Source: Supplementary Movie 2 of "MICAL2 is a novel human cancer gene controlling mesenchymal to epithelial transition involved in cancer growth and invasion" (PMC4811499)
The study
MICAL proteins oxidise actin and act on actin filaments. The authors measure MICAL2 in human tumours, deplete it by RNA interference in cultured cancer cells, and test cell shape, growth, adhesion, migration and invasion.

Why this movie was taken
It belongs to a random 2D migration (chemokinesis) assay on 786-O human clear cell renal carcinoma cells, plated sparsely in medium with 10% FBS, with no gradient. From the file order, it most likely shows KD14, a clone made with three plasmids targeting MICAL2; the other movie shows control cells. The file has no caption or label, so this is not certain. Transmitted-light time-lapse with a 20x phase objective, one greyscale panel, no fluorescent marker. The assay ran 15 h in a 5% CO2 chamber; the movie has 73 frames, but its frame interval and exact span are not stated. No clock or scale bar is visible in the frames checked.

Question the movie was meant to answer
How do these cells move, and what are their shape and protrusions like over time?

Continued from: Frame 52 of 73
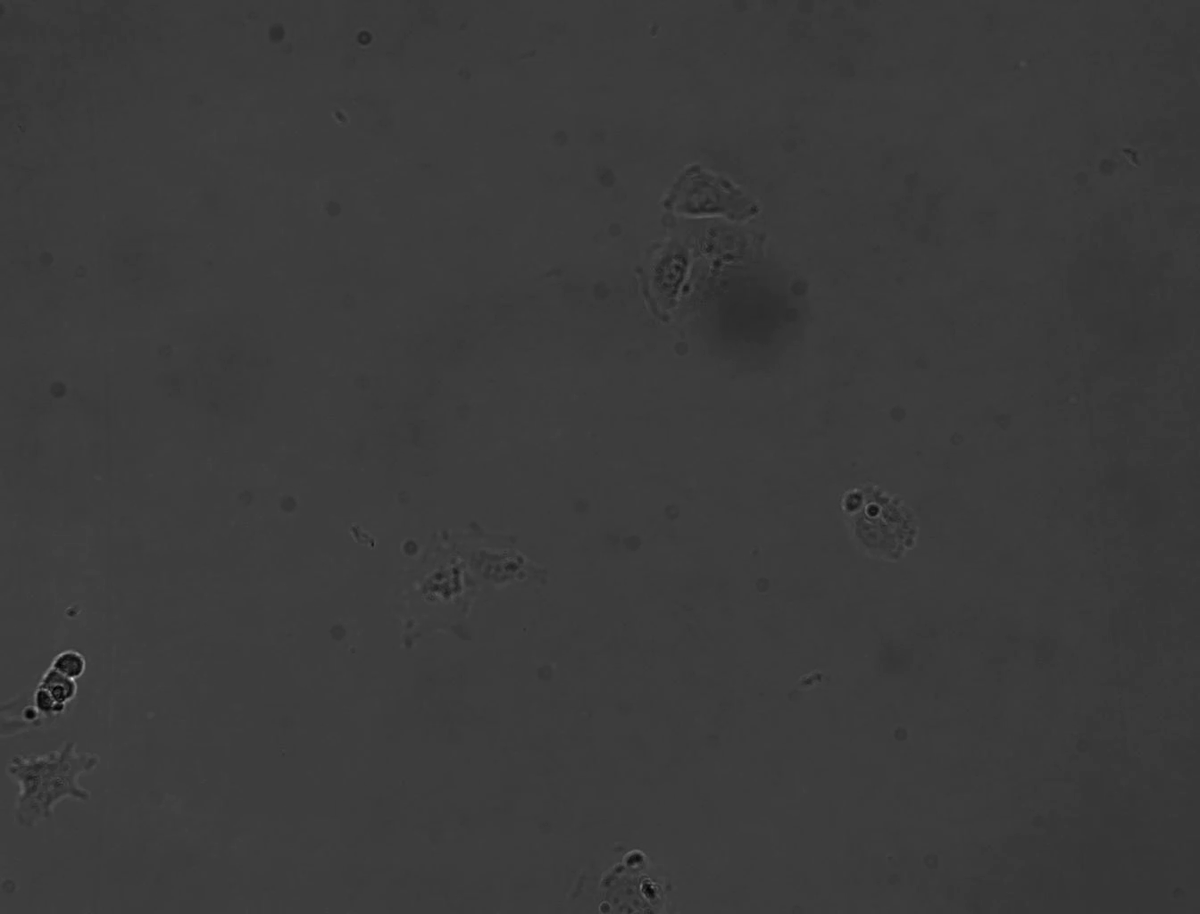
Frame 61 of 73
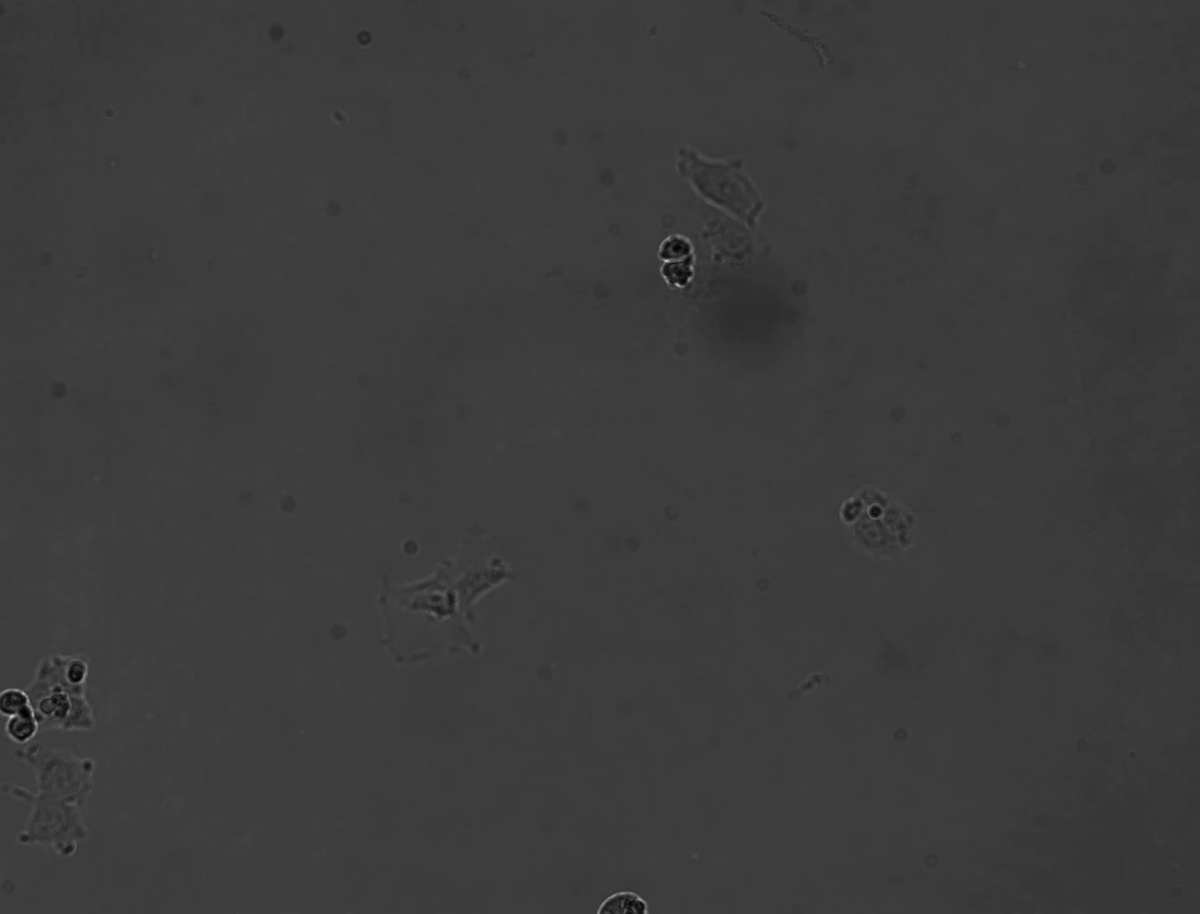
The cells keep cycling through mitosis. In the upper cluster, the narrowing lower left cell rounds abruptly, leaving a short residual tail, becomes a smooth sphere for a few frames and then splits into two compact daughters with still irregular, blebbing surfaces. At the left edge, a flat cell beside the dark cluster also rounds and splits into two, so loosening of adhesions and cortical tightening still work. The bottom cell suddenly rounds too; entry into mitosis is likely, but it has not divided.

The lowest left-edge star broadens and resolves into two flat cells joined end to end. Above them, the two recently formed spheres run together into one tapering outline, then spread around the dark bodies. They are probably overlapping sisters, although failed separation is possible. The dark bodies stay compact while the living cells spread, as expected of remnants of the collapsed cell, either stuck on top or engulfed; one of them changes place over the spread cell.

The top cell detaches further and elongates with little travel. One central cell spreads a broad lamella whose concave edges between corners suggest tension between adhesions; the inclusion-rich cell stays put.

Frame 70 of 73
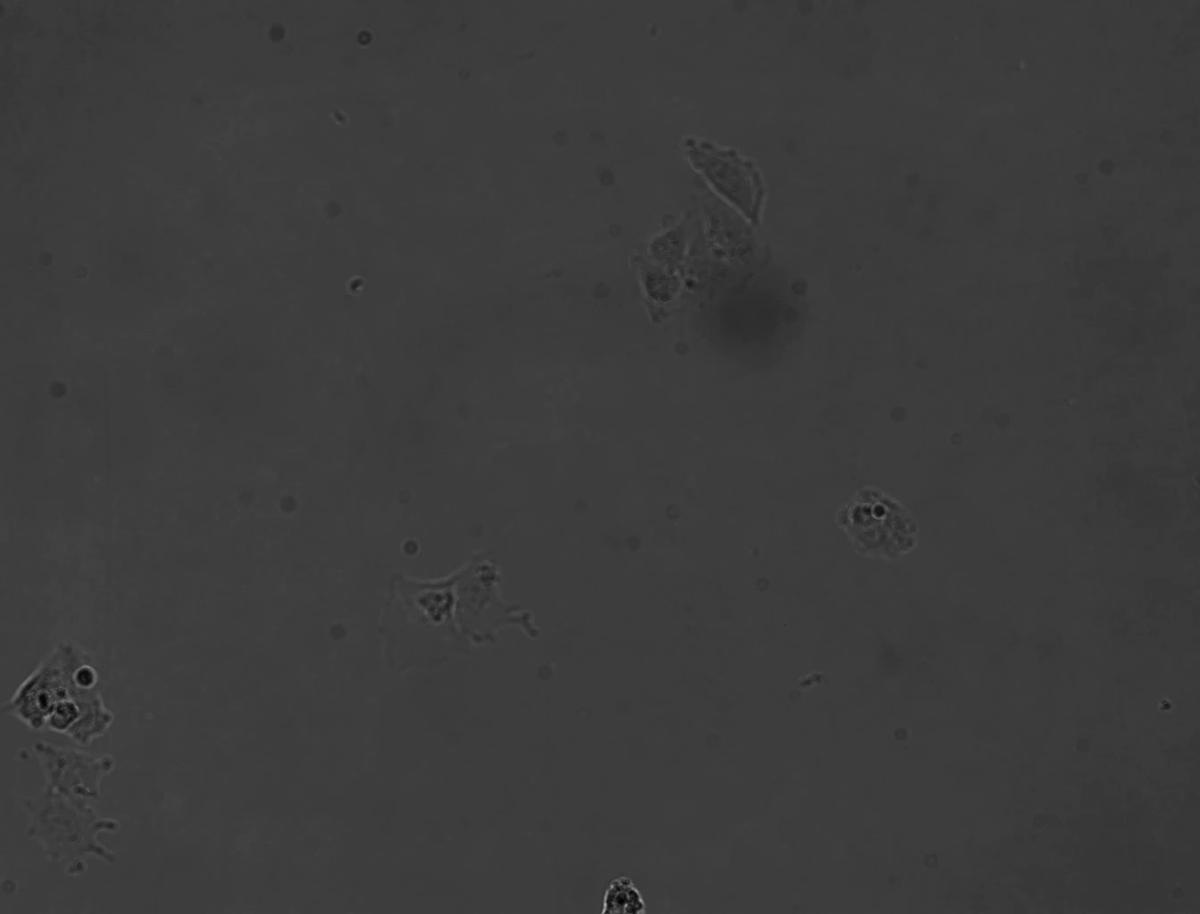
The newly divided cells return from mitosis to adhesion, and fast. In the upper cluster the two daughters stay round for the first few frames, then flatten within about one or two into what looks like a single patch. Two nuclear regions soon separate inside it, leaving thin cells that touch their central neighbour. Integrin adhesions and protrusive actin probably rebuild as cortical tension relaxes, which supports a completed division there.

The left-edge pair is less clear. Its two spheres press together into one oval body, which flattens against the cell holding the dark bodies. Overlapping daughters are likely, since the upper pair also merged in outline before separating, but regressed cytokinesis cannot be excluded. The rounded bottom cell stays smooth until the last frame, then abruptly becomes a narrower, blebbing column that reaches further into view. That elongation favours division over death, because polar blebbing commonly accompanies cytokinesis in other cells.

In the central pair, one cell's broad lamella thins to a faint margin that largely keeps its extent, while its partner widens and extends a forked process, both bodies nearly fixed. The top and inclusion-rich cells still gain little ground.

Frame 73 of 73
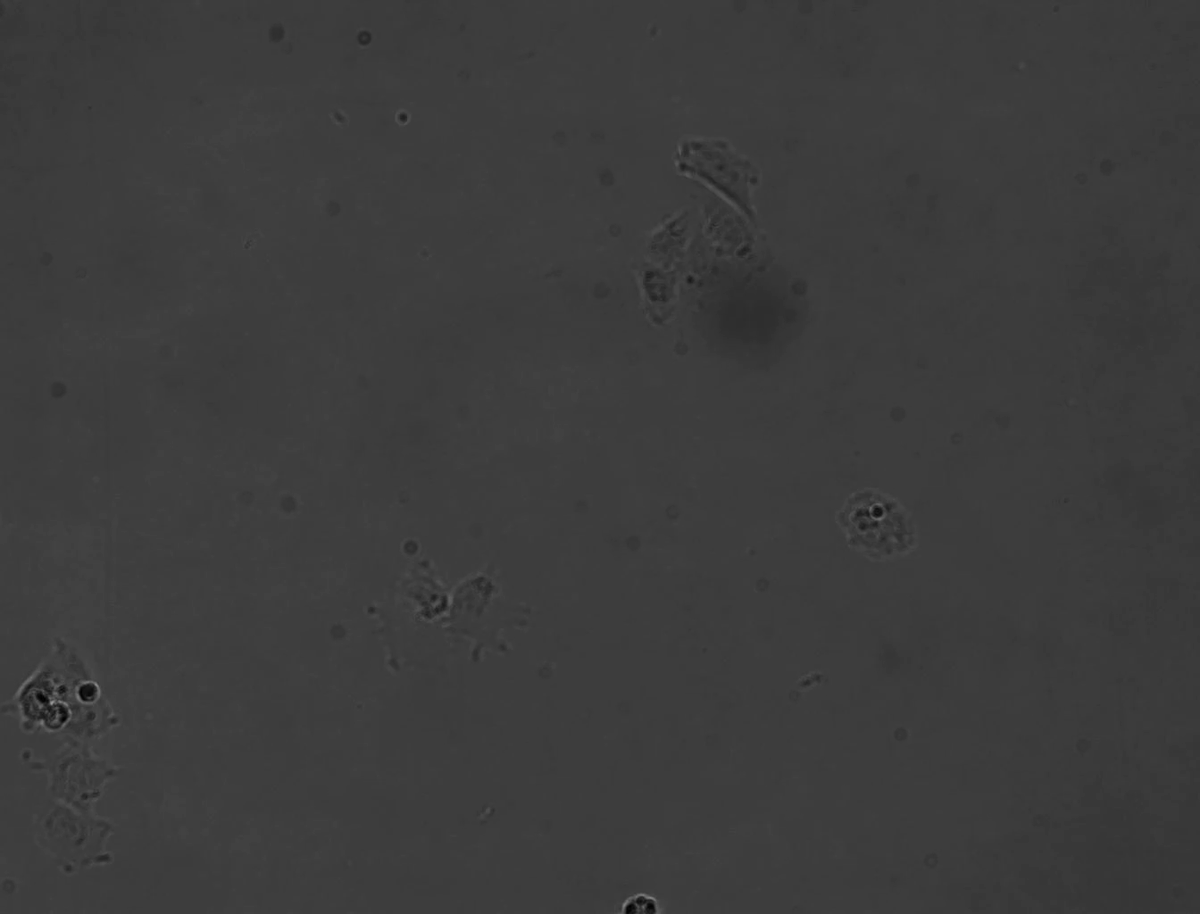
The cells end as they began, reshaping their edges while travelling little. The bottom cell shows the clearest event: right after its blebbing frame it is two rounded lobes meeting at a bright cleft, with thick inclusions in the visible one. It was therefore in cytokinesis, not dying, although its daughters then sink toward the field border and their respreading is not seen.

In the central pair, one cell's taut, concave upper edge gives way within one or two frames to scattered knobby tips, and its partner's forked process shortens. Arms under tension probably lost some adhesions and retracted, while the bodies stayed nearly fixed. The top cell broadens its free margin and shifts slightly toward it, keeping a pointed rear corner: brief polarity, not sustained migration. At the left edge, the paired daughters' nuclear regions show more clearly, and the upper one closes the gap to the cell above, which spreads a thinner margin around the persistent dark bodies and so is alive.

Overall, protrusion, adhesion and division continue while lasting polarity is rare. Cells in the paper's control movie instead carry broad fronts and can travel several cell lengths, so the contrast fits MICAL2 loss, although two fields cannot prove it.

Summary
These cells move by pushing out actin-driven protrusions, gripping the substrate and pulling the rear along; travel requires one front to persist. Here fronts rarely last. If the movie spans 15 h (about 12.5 min per frame), the first seven hours (frames 1–34) are mainly spreading and edge remodelling: compact, knobby cells open into thin lamellae, extend competing arms and withdraw them around nearly fixed bodies.

From about frame 32 (6.5 h), mitosis becomes a major cause of shape change. One upper-cluster cell rounds at frame 32 and cleaves at 35. The lowest left-edge cell divides at frame 47 (about 9.5 h), another left-edge cell very probably at 50, a second upper-cluster cell and a third left-edge cell at 61 (about 12.5 h), and the bottom cell at 71. Most daughters flatten within a few frames, so adhesion is released and rebuilt; two left-edge pairs merge in outline, so their final separation is less certain, and the bottom pair is lost at the field border. By frame 73, the central pair has retracted taut margins and the top cell has shifted only modestly.

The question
The movie answers its descriptive question. The cells protrude actively but travel little: in cells followed throughout, bodies end within one cell length of their start, about half a length for the top cell. Shapes change from compact to three-armed, triangular or broadly spread (frames 16–34), then to wide margins with concave edges (frame 61) and scattered tips (frame 73). Polarity is brief.

The paper's control movie looks different. Its cells carry broad, curved lamellipodia and narrow rears, and one ends roughly five cell lengths from its start, though others turn back. The supplement says the knockdown cells did not polarise in 2D, which this movie supports. Both movies contain divisions, so mitosis alone does not explain the contrast. With one field each, few cells, more cell contact in this field and no rescue, the movies cannot prove that MICAL2 loss is the cause; tracking many cells and re-expressing MICAL2 would test it.

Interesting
1. *Clustered divisions.* Six of about eleven cells round and appear to divide, all in the second half. Four spend about three or four frames (roughly 40–50 min) round before cleaving, but the lowest left-edge cell takes about eight and the bottom cell about ten or eleven. They may have partly synchronised after plating, or this may be chance; the slow ones may have been delayed in mitosis. Division is well supported; synchrony and delay are guesses. Longer imaging with a cell-cycle reporter and histone marker, beside controls, would test them.

2. *Dark bodies in a living cell.* After a left-edge cell collapses into blebs (frame 42), its neighbour divides beside it and the daughters spread around persistent dark bodies (frames 53–73). They may have engulfed a dying cell, or remnants may merely adhere to them. Confidence is low because cells overlap. Membrane and lysosome labels, a caspase reporter and confocal sections could distinguish these.

3. *A stationary inclusion-rich cell.* This cell stays put throughout, yet its interior is active: one dark round inclusion crosses the body between frames 34 and 43, and a large crescent-shaped one at its edge breaks up after about frame 61. It could be lipid-laden, vacuolated or stressed, or carry material on its surface. Its immobility is clear; a link to the inclusions is speculative. Lipid and lysosome dyes, viability markers and tracking of many such cells would test it.

